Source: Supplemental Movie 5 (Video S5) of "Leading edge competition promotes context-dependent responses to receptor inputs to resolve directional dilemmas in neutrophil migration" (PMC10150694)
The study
The authors let HL60 neutrophil-like cells follow an fMLF gradient through microfluidic channels (6 µm wide, 3 µm high) that split symmetrically around oval obstacles, and ask how a cell with a front in each branch settles on a direction. Light is used to activate a receptor locally.

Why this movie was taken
It is an example of the "early stimulation" competition assay. The differentiated HL60 cell expresses parapinopsin, a light-activated Gi-coupled receptor, and a red/far-red FRET sensor for Cdc42, a cell-front signalling protein. The cell first migrates unperturbed; once both fronts extend at least 2.2 µm past the obstacle apex, the left front receives 5 pulses of 407 nm light, 3 s apart, marked by a magenta circle. Left panel: registered sensor fluorescence (grayscale, labelled "raw fluorescence"). Right panel: Cdc42 activity as FRET ratio, blue low to yellow high (0.96 to 1.18). One frame every 3 s, clock 0 to 189 s. Scale bar 25 µm.

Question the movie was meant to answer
Does a brief, early receptor input at the left front affect which branch the cell takes?

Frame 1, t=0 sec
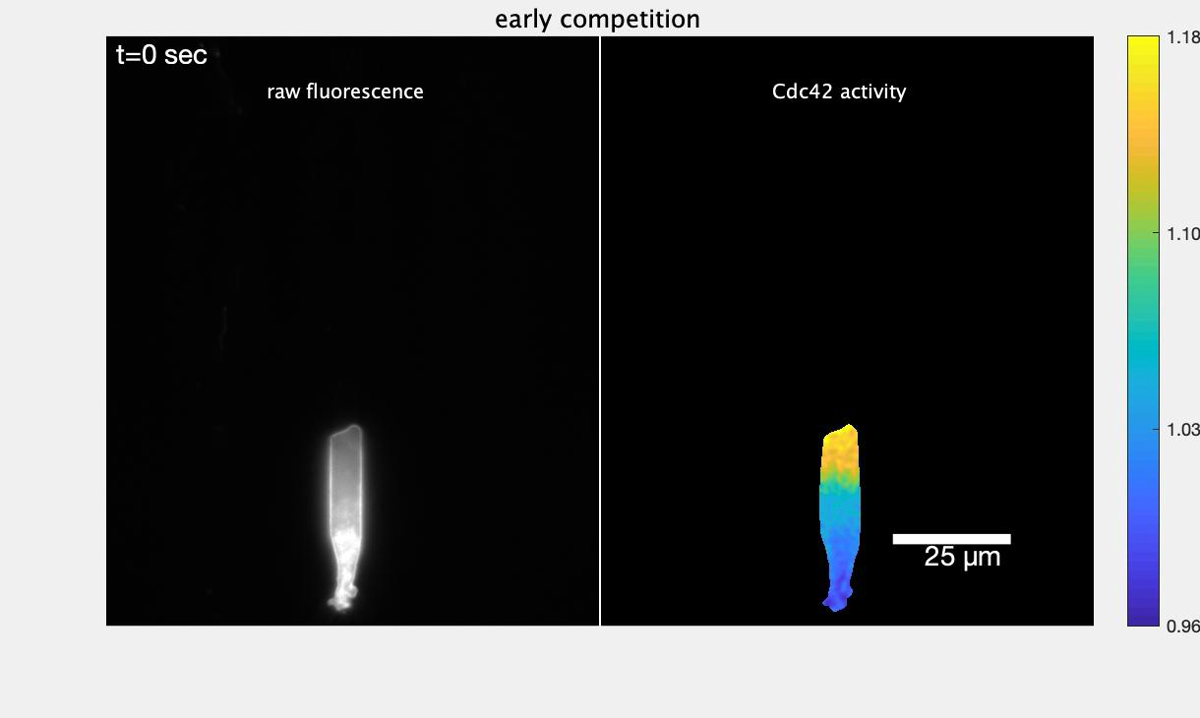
The system is a single neutrophil-like HL60 cell that fills a narrow channel and is polarized along it. In neutrophils generally, fMLF receptors signal through Gi to activate Cdc42 and Rac, which drive the actin assembly that pushes the leading edge. RhoA and myosin contract the rear, and mutual inhibition plus membrane tension help keep one front dominant. A symmetric fork challenges that arrangement: the front must split, and two fronts then compete for one cell body. Parapinopsin lets light add Gi input to the left front soon after splitting, testing whether a brief, early advantage biases the outcome.

For now the cell is unstimulated and has a single front, with no sign yet of branching. Cdc42 activity is highest in roughly the leading 12 µm of a cell about 40 µm long, then falls through the body to its lowest values in the tail. The leading edge spans the channel and is slightly slanted, while the rear tapers into a narrow, knobbly uropod, consistent with contraction and retraction. Sensor fluorescence is brightest in this tail, where activity is lowest, so it probably reflects bunched membrane or greater sensor content rather than signalling. One frame cannot show speed, but this polarity is that of a migrating cell.

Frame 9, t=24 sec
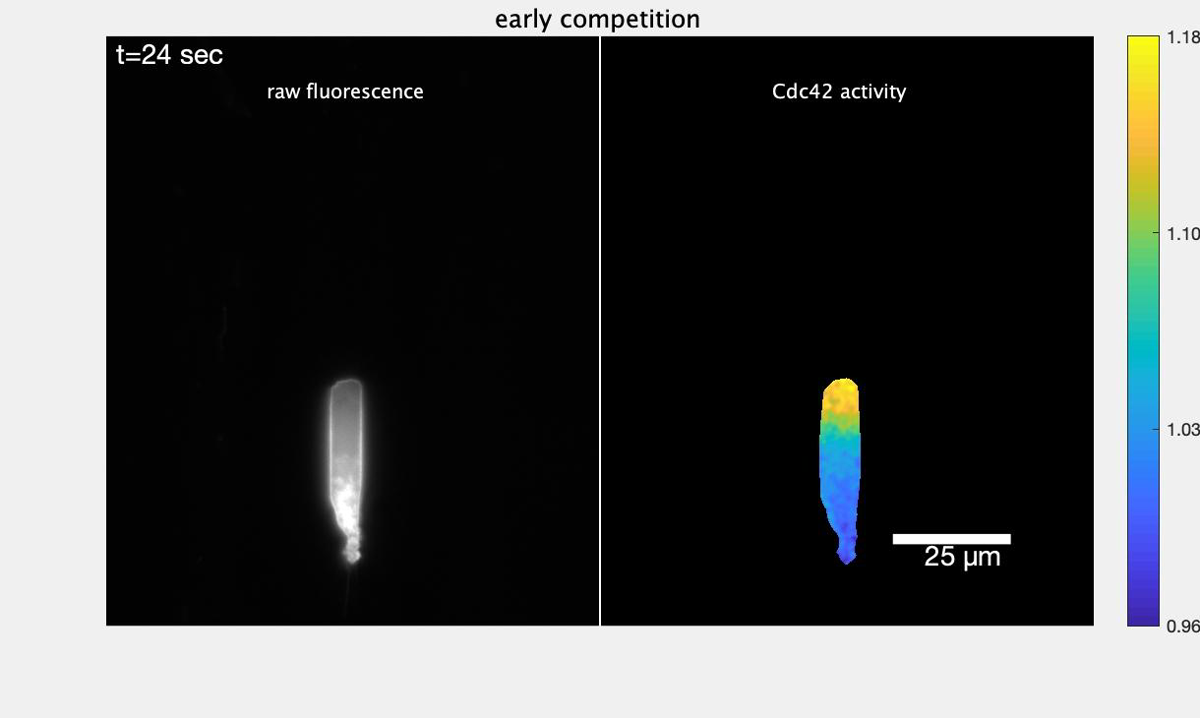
The cell is crawling steadily up the channel, with front protrusion and rear retraction matched. Over 24 s both ends advance about 10 µm, roughly 0.4 µm/s, and cell length stays near 40 µm. This confirms that the polarity in the first frame was that of a migrating cell. Probably Cdc42- and Rac-driven actin assembly pushes the front while myosin contraction draws in the uropod, with membrane tension and cortical flow helping to couple them; none of these is imaged here.

High Cdc42 activity travels with the leading edge, so the cell continually renews it at the new front. This zone wavers by about 1 µm from moment to moment and thins slightly overall, from about 12 to 10 µm deep, without any loss of speed. The edge itself shifts between slanted, shallowly notched and rounded within seconds, suggesting that local protrusions take turns leading under one shared Cdc42 domain. These brief notches are not branching. The uropod loses its side knobs as it retracts. No light pulse has been given, so this is the unperturbed baseline.

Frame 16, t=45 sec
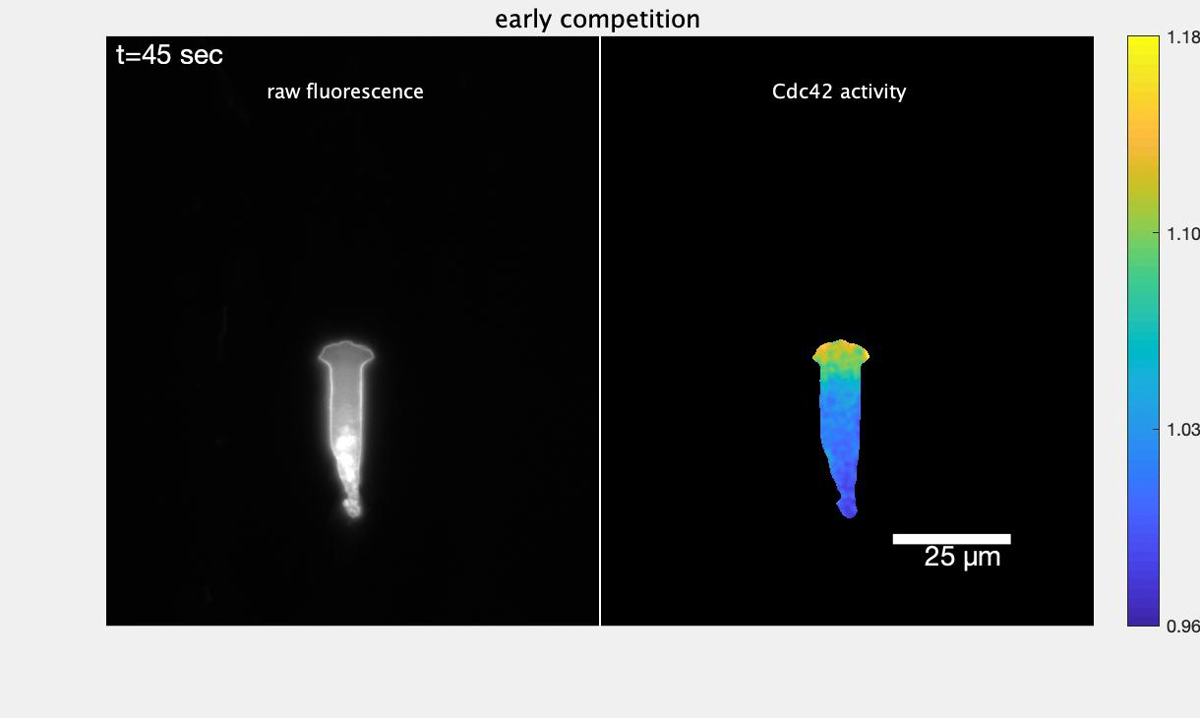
The cell has reached the fork, and its single front is fanning out into both branch entrances. Until 36 s it fills the straight channel. From 39 s the leading edge widens on both sides, reaching about 12 µm across by 45 s, almost symmetrically. Actin assembly, no longer held in by the side walls, probably pushes outward there. Forward advance slows from about 0.45 to 0.3 µm/s as growth goes sideways, while the uropod keeps retracting near 0.4 µm/s, so the cell shortens slightly.

The fan is still one convex front, not yet two competing ones. Cdc42 activity spreads across it, and at 45 s the high zone is thinner, kept along the rim and at both corners while the region behind falls. The front's signal may be thinning over a longer edge, but activity also dipped at 39 s and recovered by 42 s, so this may be fluctuation. No light pulse has come, so the broadening is the cell's own response to the fork.

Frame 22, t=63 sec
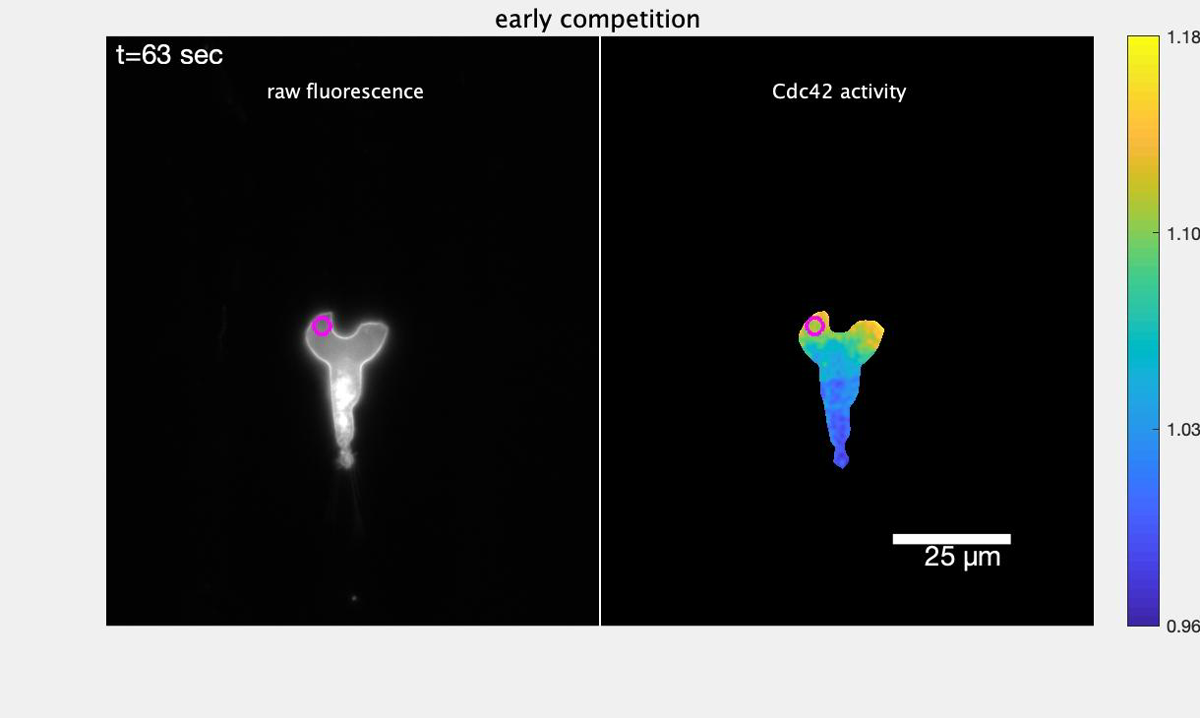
The cell has split its single front into two, and the light input has just begun. The leading edge dents against the obstacle apex from 51 s, and by 57 s two lobes flank a clear notch. The high Cdc42 zone divides with them, falling at the apex and persisting in the lobes. Its recovery across the fan at 48 s suggests the 45 s thinning was mostly fluctuation.

The fronts are already unequal in activity before stimulation, though level in position. At 57 s Cdc42 activity drops in the left lobe more than in the right. From 57 to 63 s the left front surges at about 0.5 µm/s against 0.25 µm/s for the right, opening a lead of almost 2 µm, and its activity rises at the inner tip while the right keeps a broader active zone. The first pulses come at 60 and 63 s. Early Gi-driven actin assembly could sustain this surge, but a small left point existed at 57 s and the lead was already about 1 µm at the first marked pulse, so the surge probably began without light.

The uropod speeds up to about 0.6 µm/s, leaving faint trailing strands, probably retraction fibres. The cell shortens to about 34 µm as its body feeds both branches.

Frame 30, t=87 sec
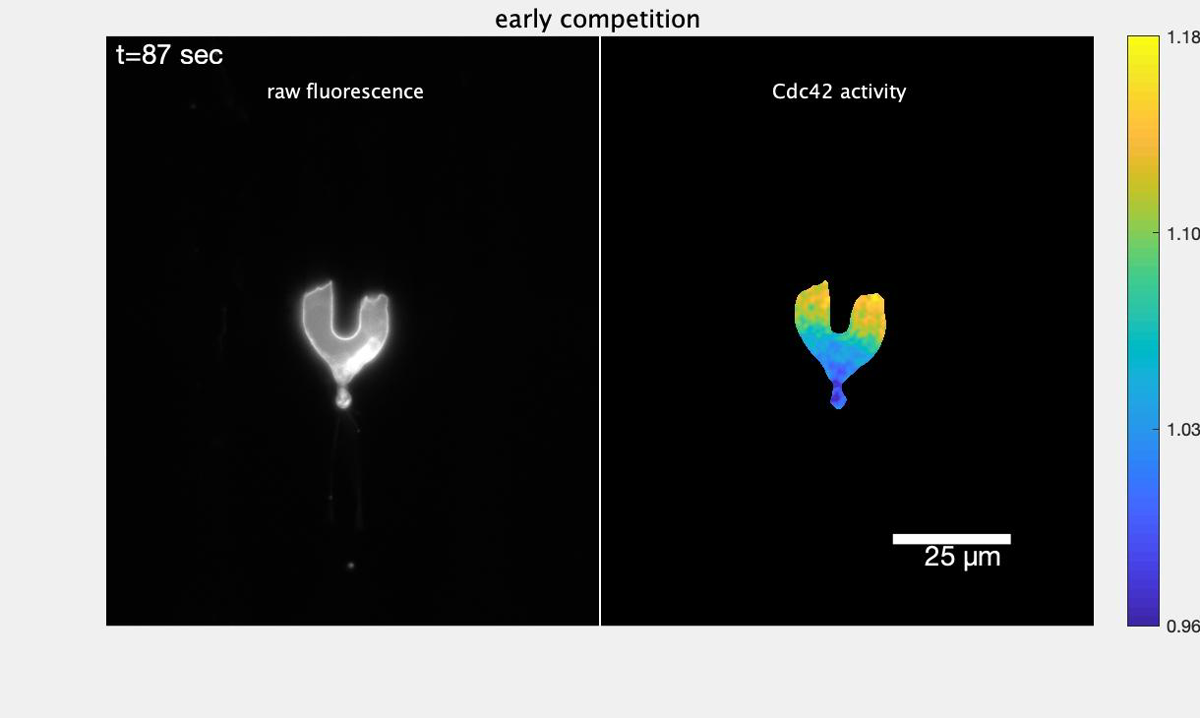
The cell finishes its light pulses with two fronts still competing, so the early input has not produced an immediate winner. During the pulses the left front pulls away, its lead growing from almost 2 µm at 63 s to about 3 µm by 69 to 72 s as it advances at 0.33 µm/s against 0.2 µm/s for the right. After stimulation ends both advance at about 0.25 µm/s, so the left keeps its lead but gains no more.

Cdc42 activity stays high at the left tip during the pulses, while the right front's falls steadily to a low at 75 s. This could reflect local Gi input plus competition for shared components or tension, but the fronts also fluctuated unstimulated, and the right edge is folding into a blurred ruffle at 75 s, which may lower its reading. After the last pulse, activity spreads in both fronts and recovers strongly at the right tip. By 84 to 87 s the right zone is at least as strong as the left, so any light advantage in signalling is probably short-lived. In related neutrophil-like cells, Cdc42 responses to this receptor fade as soon as the light pulses stop [PMC8595684].

The uropod retracts near 0.5 µm/s into a thin neck and bead, shortening the cell to about 28 µm as both arms grow. Bright sensor-rich material, central until 78 s, shifts toward the base of the right arm from 81 s; it may be internal membranes or displaced cell contents, and does not by itself establish a choice.

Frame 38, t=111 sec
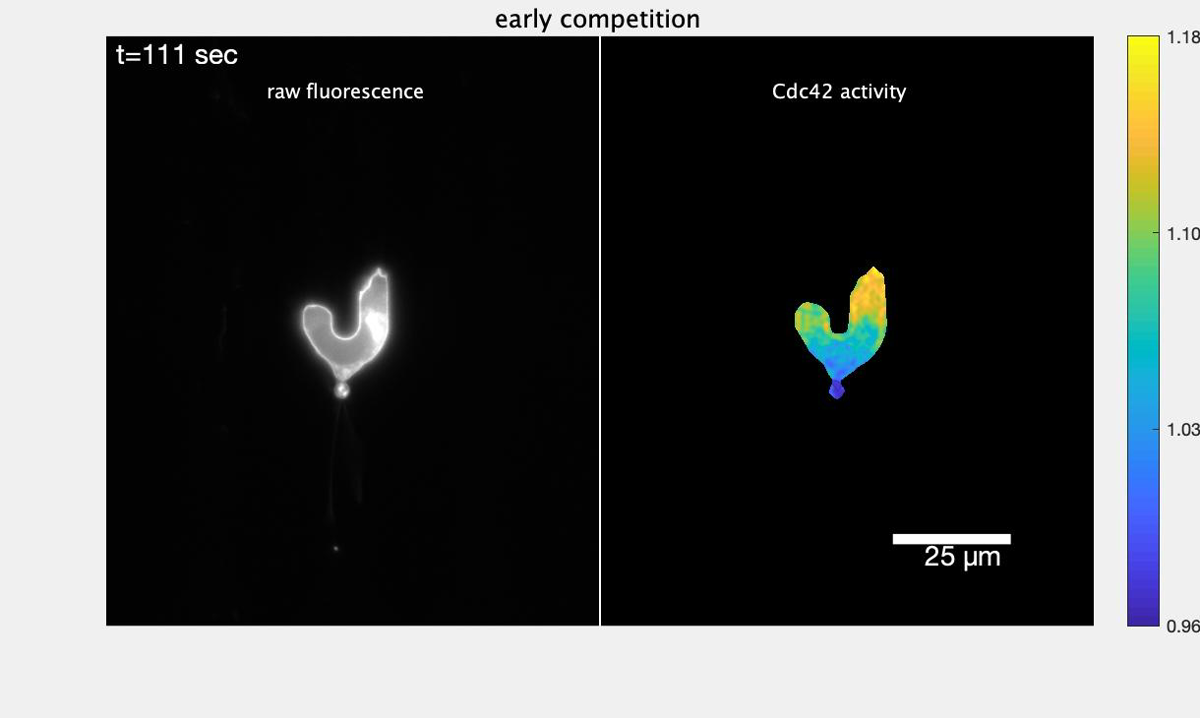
The cell is now breaking the tie in favour of the unstimulated right front, so the early light input has not secured the left branch. First the whole cell pauses. From 87 to 96 s the left tip stops and slips back slightly, the right gains well under 1 µm, and the uropod slows from 0.5 to about 0.1 µm/s. Yet Cdc42 activity is strong in both fronts and reaches toward their shared base. Rising membrane tension, which protrusion generates across HL-60 cells [PMC10553818], could hold both fronts back; so could a shortage of cell body to draw on, now that only a neck and bead remain behind the fork.

The tie breaks from 96 s. The left front loses activity from 99 s, when the tips draw level, then rounds up and retracts about 4 µm by 111 s while the right advances about 5 µm (0.33 µm/s). Active Cdc42 alone therefore does not keep a front growing; actin assembly, tension or contractility probably also matter. The right's restart as the left withdraws fits released tension or freed cell contents, though cause is unproven. Its activity dips with the left's at 108 s but recovers strongly by 111 s, when the left recovers only weakly.

With the uropod nearly still, the retracting left arm probably supplies the right. Bright sensor-rich material has moved farther into the right arm.

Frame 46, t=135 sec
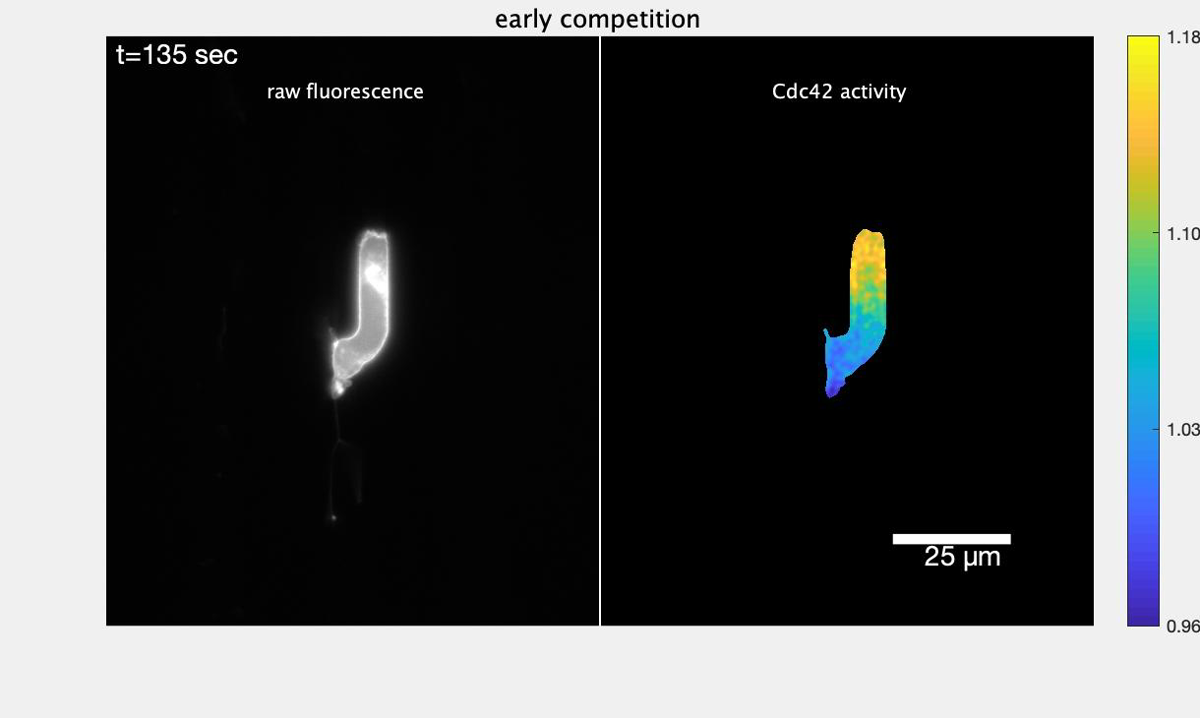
The cell has resolved the competition and commits to the right branch, absorbing its stimulated left arm. The left arm shortens at about 0.35 µm/s until 126 s, then collapses into a blunt corner with a thin strand, probably a retraction fibre. Its Cdc42 activity falls from intermediate to the cell body's low level by 123 to 126 s, while a stub remains, and is almost tail-like by 135 s. The former front is therefore becoming part of the rear, perhaps with myosin contracting it, though myosin is not imaged.

The right front advances about 8 µm (0.33 µm/s), changing from pointed to blunt as it fills the channel. Its Cdc42 stays high at the tip, restoring one front-to-back gradient. The uropod barely moves, supporting the idea that the withdrawn arm supplies the winner. Sensor-rich material travels up the right arm behind the tip.

In this cell, the brief early input did not determine the branch; one cell cannot exclude a weaker bias.

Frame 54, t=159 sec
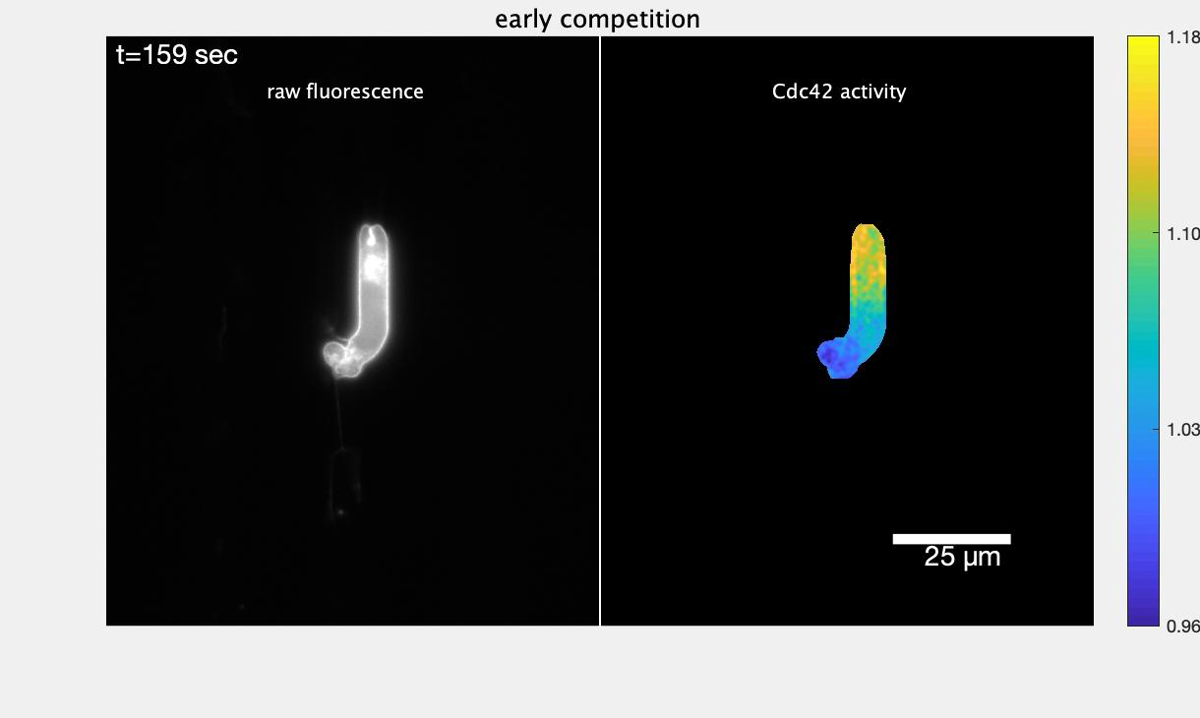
The cell keeps its choice of the right branch but pauses there, as the surviving front stalls and both ends round up into blebs. After advancing at about 0.33 µm/s, the front gains only about 1 µm net in 24 s. From 141 to 156 s small, round, membrane-bounded lobes bulge from its edge and subside in turn, looking like blebs rather than a broad actin-driven sheet. By 159 s two rounded lobes stand side by side with a bright fold of membrane tucked between them. Cdc42 activity dips at the tip around 144 to 150 s, when these lobes form it, and mostly recovers by 156 to 159 s, yet the high zone behind persists. As when both fronts stalled, active Cdc42 does not guarantee advance; actin assembly may be faltering or tension holding it back.

At the fork, a small blister appears on the left stub at 144 to 147 s. From 150 s the pointed uropod and stub give way to rounded, low-Cdc42 swellings, also bleb-like. In other cells blebs form when contractile pressure lifts membrane off the cortex. Their appearance at both ends fits a cell-wide rise in pressure or slack membrane from the absorbed arm, neither measured here. The rear shifts up about 4 µm, trailing thin fibres whose attachment might slow the cell. The left front does not re-form.

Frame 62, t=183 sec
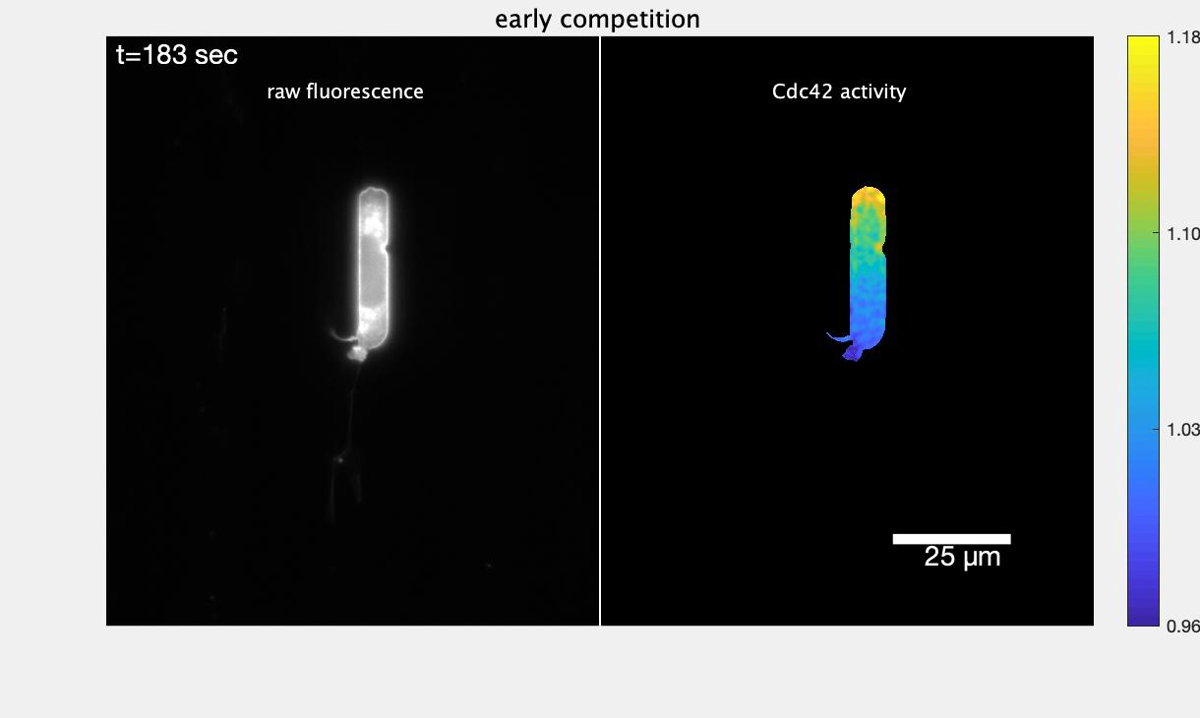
The cell ends its pause and moves fully into the right branch as a single-front, migrating cell. Its leading edge advances about 8 µm (0.34 µm/s, its speed before the stall). One of the two lobes left by the blebbing front restarts at 162 s beside the membrane fold, then broadens to fill the channel width by 171 s. Cdc42 activity at the tip rises as it does so, so a Cdc42-rich front has replaced the blebs.

The fold is pushed to the flank and by 165 s forms a notch between the new protrusion and the old cap, staying put while the tip moves on. High Cdc42 activity narrows from a deep zone to roughly the leading 5 µm, sharpening the gradient. It dips at 171 to 174 s and recovers by 180 s, while the tip keeps advancing, so activity and advance are again only loosely matched.

The swollen rear is drawn in, shrinking to a small low-Cdc42 knob, consistent with contraction and reabsorbed bleb-like membrane. It first slips back almost 2 µm to 165 s, so the cell lengthens by about 4 µm to 38 µm. It then follows at about 0.3 µm/s, nearly matching the front. Thin strands still lead to the left branch and old channel, probably retraction fibres too weak to hold the cell.

